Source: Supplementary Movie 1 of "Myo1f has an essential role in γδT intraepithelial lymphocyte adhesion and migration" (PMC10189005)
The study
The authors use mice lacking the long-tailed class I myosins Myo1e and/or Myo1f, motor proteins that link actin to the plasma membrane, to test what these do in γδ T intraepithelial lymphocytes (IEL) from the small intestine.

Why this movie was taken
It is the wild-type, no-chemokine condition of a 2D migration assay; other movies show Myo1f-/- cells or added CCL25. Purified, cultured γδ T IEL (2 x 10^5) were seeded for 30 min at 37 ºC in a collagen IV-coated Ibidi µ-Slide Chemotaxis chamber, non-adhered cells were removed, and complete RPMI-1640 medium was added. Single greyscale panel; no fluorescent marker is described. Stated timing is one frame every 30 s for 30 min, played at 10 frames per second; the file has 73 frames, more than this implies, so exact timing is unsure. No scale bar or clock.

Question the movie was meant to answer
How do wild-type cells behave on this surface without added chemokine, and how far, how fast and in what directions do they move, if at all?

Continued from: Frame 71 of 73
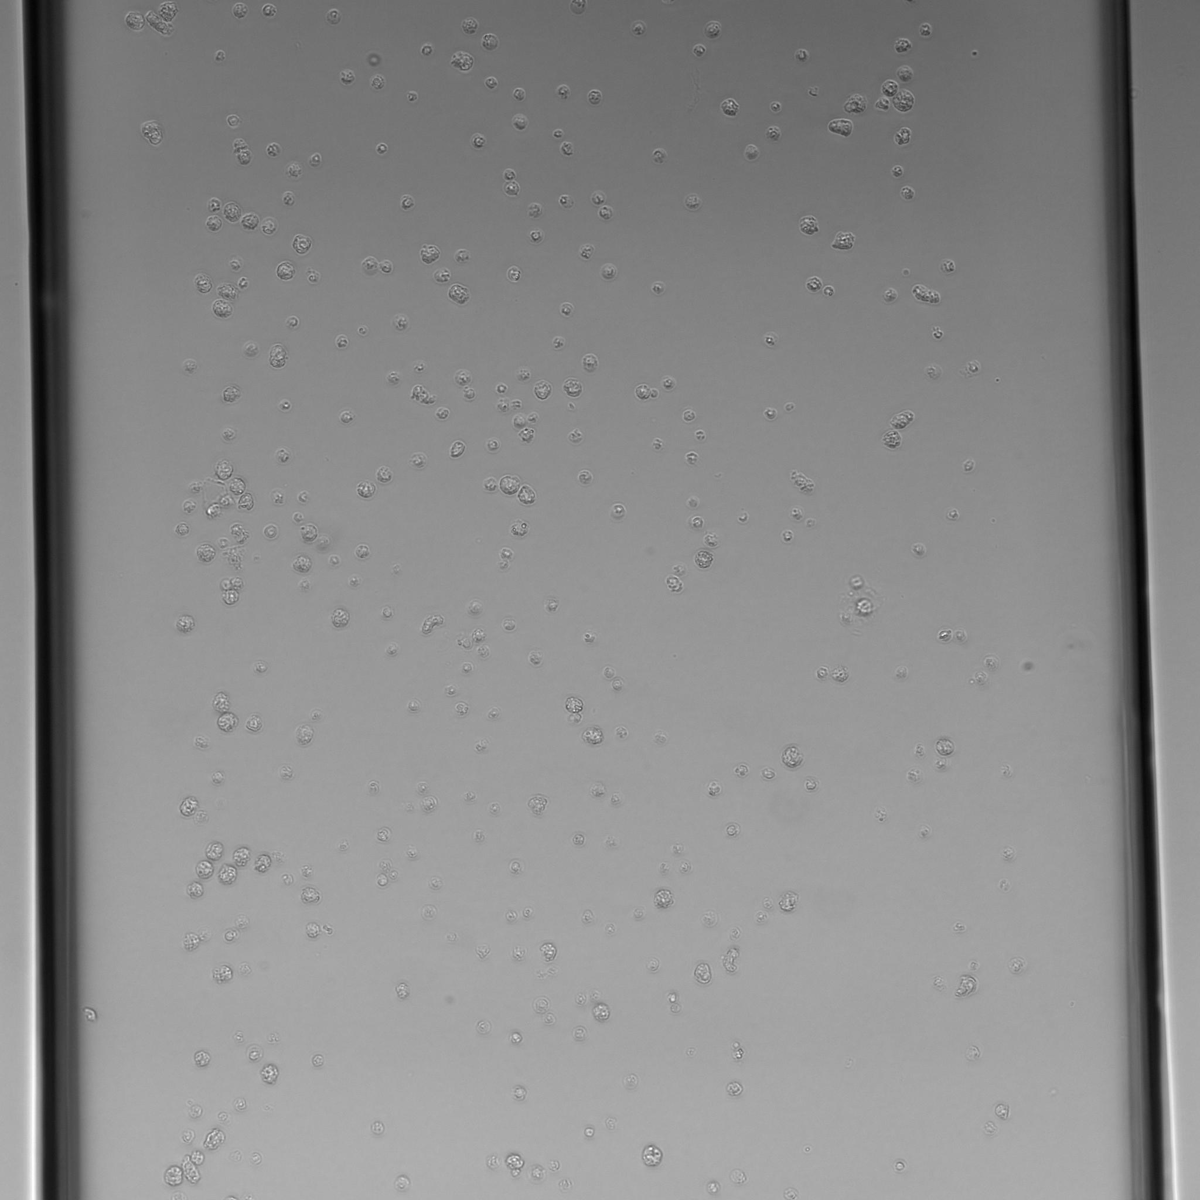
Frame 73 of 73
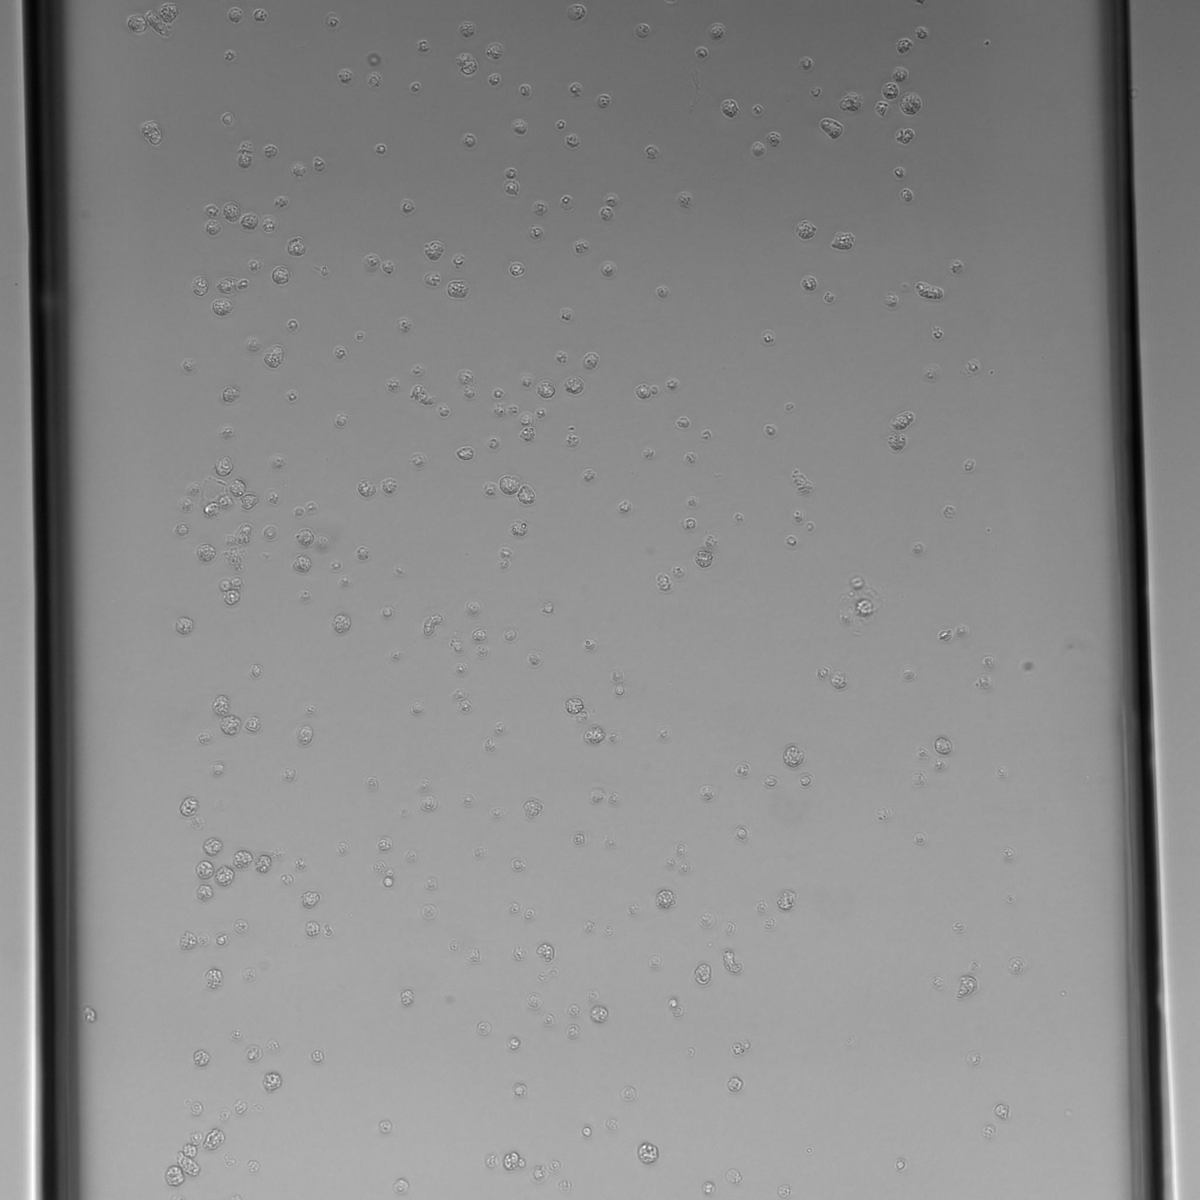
The lymphocytes end the recording with large cells mostly held and loose cells making short moves in mixed directions over a faint residual drift; the channel walls stay put, so these moves belong to the cells. In the arc, the big cells barely shift while a small one at its edge creeps a short way from the wall over two steps. Neighbouring loose cells move in different directions, which argues against uniform flow as the only cause. Thermal wandering of unattached cells is the simplest explanation; weak, undirected integrin–actin traction could add to it.

An elongated cell reverses its tilt almost in place, more like pivoting or tumbling than crawling. Cells remain round, with no resolved uropods. Over the whole movie, the shared drift has died away to a small fraction of its starting pace, while sideways wandering has continued at about the same rate, without memory of direction from one minute or two to the next. Wild-type cells without chemokine therefore show uneven attachment, fading passive drift and random wandering, with perhaps brief local motility in a few, but no sustained directed migration; this movie alone cannot assign a role to Myo1e or Myo1f.

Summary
Γδ T intraepithelial lymphocytes patrol the gut epithelium. To crawl, a T cell generally couples actin-driven protrusion to substrate adhesion and contracts its rear. Here wild-type cells meet collagen IV, probably through integrins, without added chemokine.

From the start they divide into held and loosely attached cells of all sizes; in any one interval about two in five large cells but only about a quarter of the small ones stay put. Loose cells move one way along the channel, and this drift fades steadily through the movie, from about 5 µm per minute in the first ten frames to about 0.5 in the last ten (taking the channel as 1 mm wide and the interval as 30 s). Fading residual flow is the best explanation. A weak shared heading is still present at the end.

On top of the drift, loose cells wander sideways toward either wall equally. The spread grows as random wandering would, the largest cells wander about half as fast as the small ones, and a step does not predict the next. Thermal motion is therefore the simplest cause. Brief reversals and departures around frames 33–51 fall within this scatter. Clusters loosen and tighten repeatedly. Most cells stay round, with no resolved lamellipodium or uropod.

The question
The movie answers this partly. Without chemokine, wild-type cells hold, drift, or wander without direction. Typical loose cells advance about one large-cell diameter per interval in frames 1–24, roughly 3–5 µm per minute, and much less later; this is mainly displacement, not proven crawling. The stage creeps slowly sideways and makes one large jump at frame 71, mostly against the drift, but adds little to the drift itself.

Sideways wandering is of the order expected for unattached cells, within a factor of a few, so weak crawling that turns at nearly every frame cannot be excluded. In the paper's movie of wild-type cells with CCL25, many cells are elongated, change shape and keep their direction from step to step; that behaviour is not seen here, although the field and magnification differ. Sustained directed migration is not demonstrated. Intrinsic speed, and any role of Myo1e or Myo1f, cannot be determined from this movie alone.

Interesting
1. Grip varies between neighbours. A close pair of large cells holds throughout while others pass. Integrin level or activation may differ between cells. I am confident of the difference, not the cause. Integrin-blocking antibodies, contact imaging by interference reflection and inert tracer beads would test it and separate flow from grip.

2. One elongated cell near a wall travels about one and a half body lengths sideways, and one along the drift, between frames 15 and 60, while tilting back and forth. Its main sideways run, around frames 26–38, is among the few that exceed what random wandering predicts, so it is the best crawling candidate. Yet its two-lobed outline never changes length, as a stuck doublet's would not. My confidence is low. High-magnification actin and membrane imaging, with and without an actin inhibitor, would decide.

3. Clusters form and break reversibly, notably the arc near the opposite wall (tighter at 42, looser at 60, tighter at 68). This could mean weak cell–cell adhesion, possibly LFA-1–ICAM-1, or chance contact between wandering cells. I am confident of the rearrangement, unsure of adhesion. Comparing contact lifetimes with beads, and with LFA-1 blocked, would test this.

